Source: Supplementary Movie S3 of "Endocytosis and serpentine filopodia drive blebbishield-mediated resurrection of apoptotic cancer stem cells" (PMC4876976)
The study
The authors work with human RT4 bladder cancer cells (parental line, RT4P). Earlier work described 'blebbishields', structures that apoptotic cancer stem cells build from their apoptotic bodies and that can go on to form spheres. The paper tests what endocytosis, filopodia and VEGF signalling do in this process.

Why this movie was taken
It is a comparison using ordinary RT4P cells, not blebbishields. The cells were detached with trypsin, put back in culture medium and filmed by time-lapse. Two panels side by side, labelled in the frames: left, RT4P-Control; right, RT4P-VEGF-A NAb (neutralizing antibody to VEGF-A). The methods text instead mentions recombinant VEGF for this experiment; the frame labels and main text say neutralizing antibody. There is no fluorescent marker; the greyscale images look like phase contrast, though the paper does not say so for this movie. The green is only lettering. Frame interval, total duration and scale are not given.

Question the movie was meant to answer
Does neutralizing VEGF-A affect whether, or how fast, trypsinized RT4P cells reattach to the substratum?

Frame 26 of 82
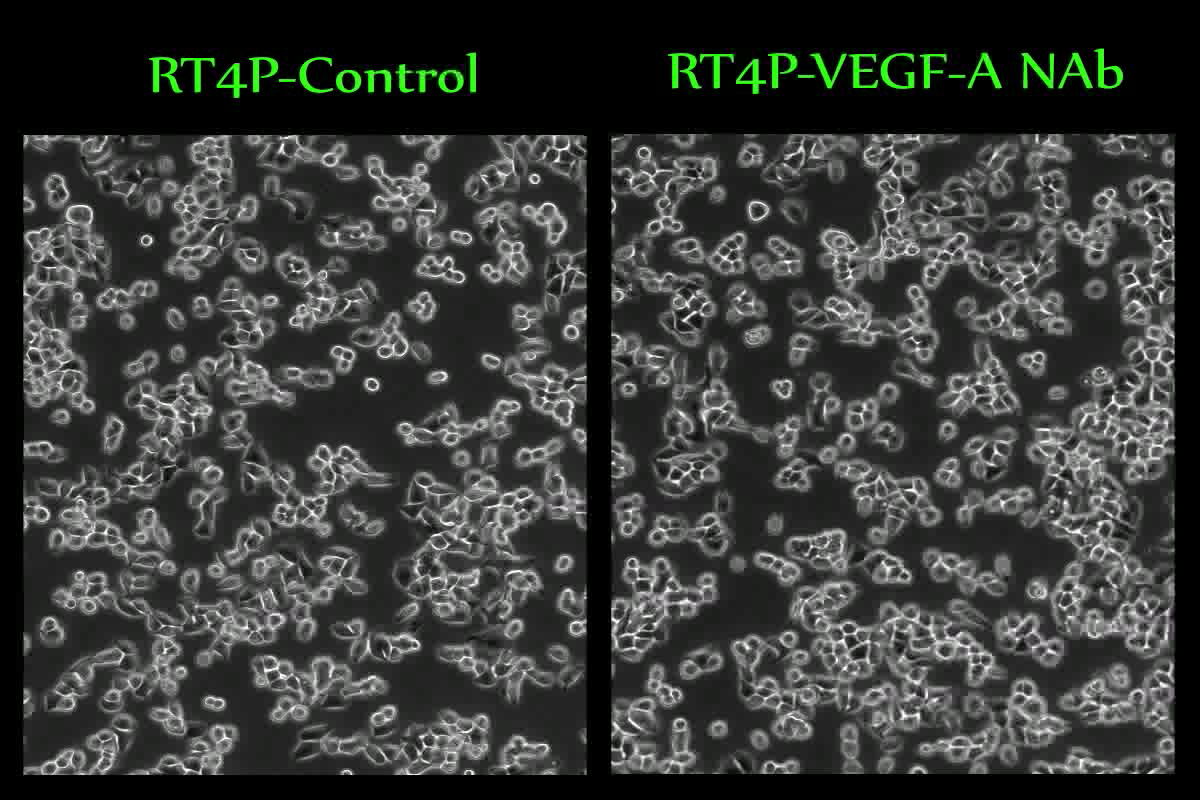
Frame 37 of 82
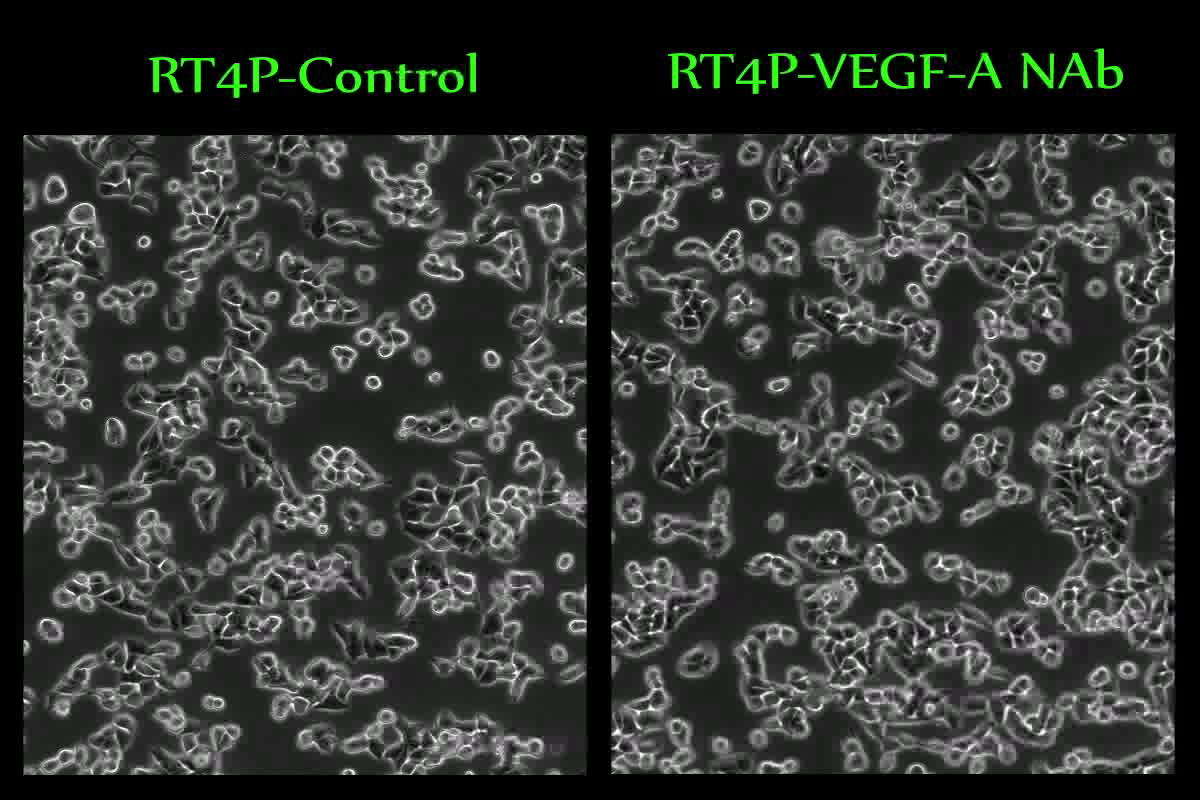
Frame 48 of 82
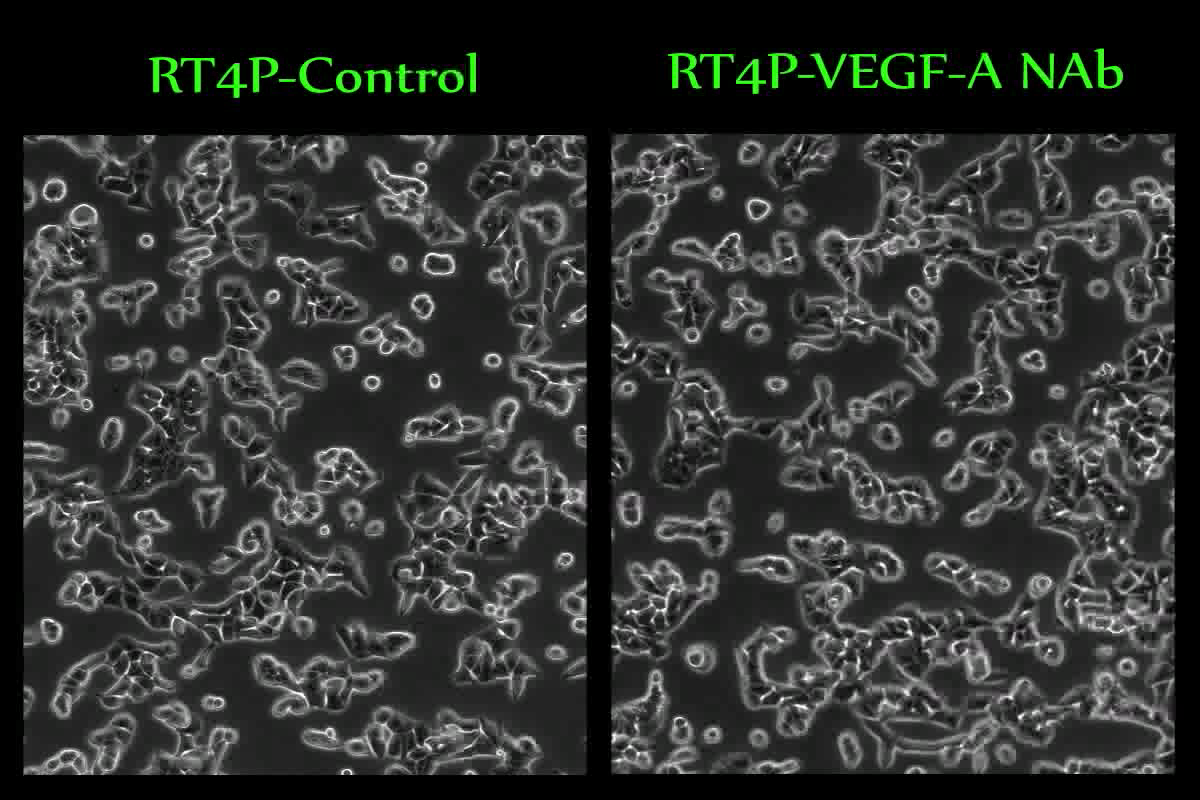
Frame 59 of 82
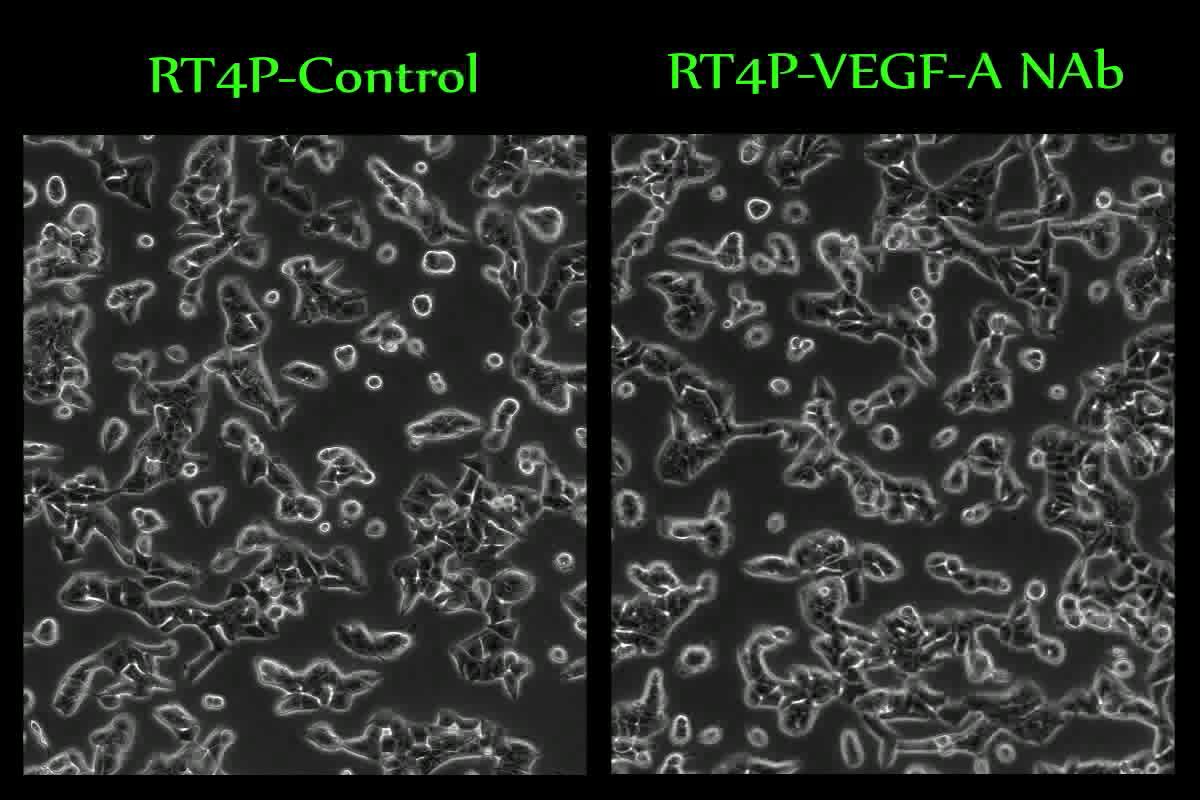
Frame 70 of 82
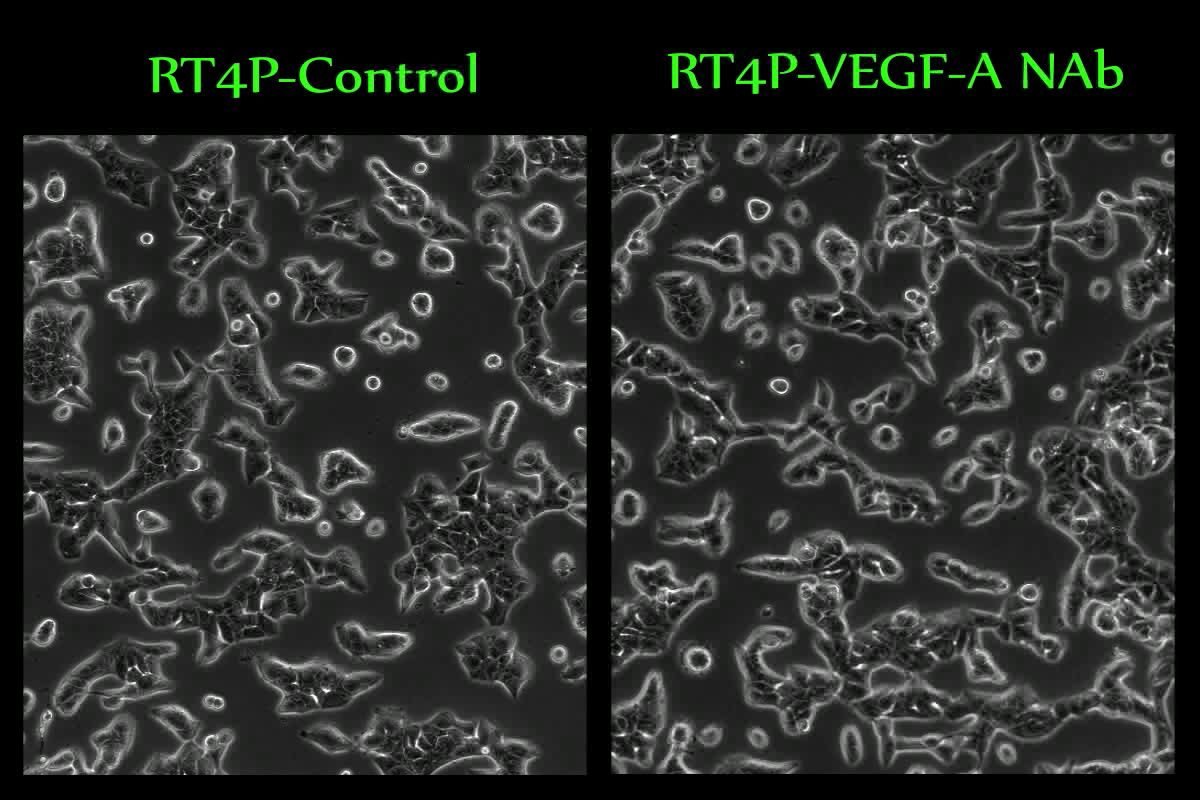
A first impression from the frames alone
A three-lobed group of cells condenses into what looks like a single smooth oval and never spreads. At frames 17-31 this group shows about three lobes with internal borders. By frames 37-38 it is one bright oval without resolvable internal borders, and it stays in place as a compact oval to the end. The cells may have compacted tightly, fused, engulfed one another or partly died. Loss of visible borders at this resolution does not prove fusion. It is notable because the study concerns structures that build spheres by joining bodies, and this is the parental comparison.

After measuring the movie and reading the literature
Three-cell cluster rounds up, as its neighbours do
A clump of three replated bladder cancer cells tightens into one smooth oval, but 8 of 9 other small isolated clumps, including 6 of 6 in the untreated panel, also become smooth and compact, so this is most likely ordinary tightening of sticky epithelial cells.

What cannot be tested comes first: the movie has no membrane, nuclear or death marker, so no measurement here can directly separate compaction from fusion, engulfment or death in the target group.

When detached RT4 cells settle on a dish they touch, stick, and pull together. The finding concerns one group in the antibody panel. The observation holds. A pair joined by a third cell shows three lobes to about frame 32, its borders fade over 33-35, and one oval outline remains from 36 to 82; nothing is seen leaving. Dark centres fall from 3 to 1; area falls from about 390 to 300 px, then slowly to 260. No splice or focus jump marks the change. Three merged cells would cover roughly 324 px, so no large loss is needed at the change itself.

The useful test is whether other clumps do the same. Of 18 groups with three or more dark centres at frame 24, six joined islands or the panel edge and two were unclear. Of the 10 left, 9 became one smooth outline: 6 of 6 control groups and 3 of 4 antibody groups, the target included (by eye). One antibody group kept three arms, and a control pair stayed two-lobed throughout. The change is common in both panels and not tied to the antibody. In one other compacted group a separate bright ring reappeared within the outline, so a smooth outline can hide a distinct body; whether that was a dividing or an enclosed cell is unresolved.

The best explanation is ordinary epithelial compaction. Its cause is inferred. The nearest opened paper reports RT4 aggregates becoming smaller, smooth and round over 24-48 h; rounding of another epithelial line needs the cadherin-catenin complex. Only the small group size is different here.

Some results go against a purely ordinary reading of the target. It keeps shrinking, while four measured groups hold or regain area, and its interior is the brightest of eight objects compared. Partial death or dormancy after compaction is therefore the main rival. A motion test put the target within the range of the others, but had no dead-cell reference and decides nothing. In the four comparison groups the automatic count fell but did not always reach one.

All seven figures of the source paper were opened and none shows these clusters. The text uses the movie only for reattachment; Methods name recombinant VEGF. None of the other three movies shows this preparation. The result is real, but ordinary.

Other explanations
Death or dormancy of one or more target cells after compaction: about 12%. For: slow late shrinkage and bright interior. Against: no fragments or blebbing seen. A motion test (aligned frame-to-frame change, frames 60-82) gave 15.6 for the target and 10.7-19.0 for seven others, with no verified dead cell as reference, so it is inconclusive.
Engulfment: about 4%. For: known in epithelial cancer cells (search result only). Against: no cell-in-cell picture in the target at 33-37. The ring-in-ring of (698,661), frames 46-51, could be read this way or as a cell rounding to divide; it is unresolved.
Fusion: about 2%. No positive evidence; border loss is common in this movie.
A cell leaving unseen: below 1%.
Focus or compression alone: below 2%; shape and area change together with the borders.
Antibody effect: not supported; 6 of 6 control against 3 of 4 antibody groups, too few to compare rates.

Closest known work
PMC5572239 (opened), nearest: RT4 aggregates form in 24 h and are smaller, compact, round and smooth by 48 h. Differs: large aggregates in low-attachment wells or hanging drops. Left as new: only that groups of about three to five cells on a culture surface do so, which is expected.
PMC10511042 (opened): DLD-1-derived masses round up with smooth surfaces, dependent on the cadherin-catenin complex; other cell line and scale.
PMC6361217 (opened): aggregation, compaction and growth phases by projected area in mammary lines.
PMC4876976 (source, opened): fusion claims concern blebbishields and mitotic cells, not trypsinized RT4P clusters.
PMC5505699, PMC12524069 (not opened): entosis, a rival only.

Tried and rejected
Automatic dark-centre count: noisy in larger groups (1 to 5 between frames), so the census was judged by eye. A check's census crashed and was rerun as a check. Areas of (112,434) and (886,434) were dropped: the threshold breaks their dim outlines. Re-emergence of bodies as proof against fusion: (755,335) shows two bright bodies by frame 82, but this could be one cell dividing, and the group itself was unclear, so it was not used; (58,189) shows only brief bulges. The motion test for death was inconclusive. No per-panel rate is claimed.

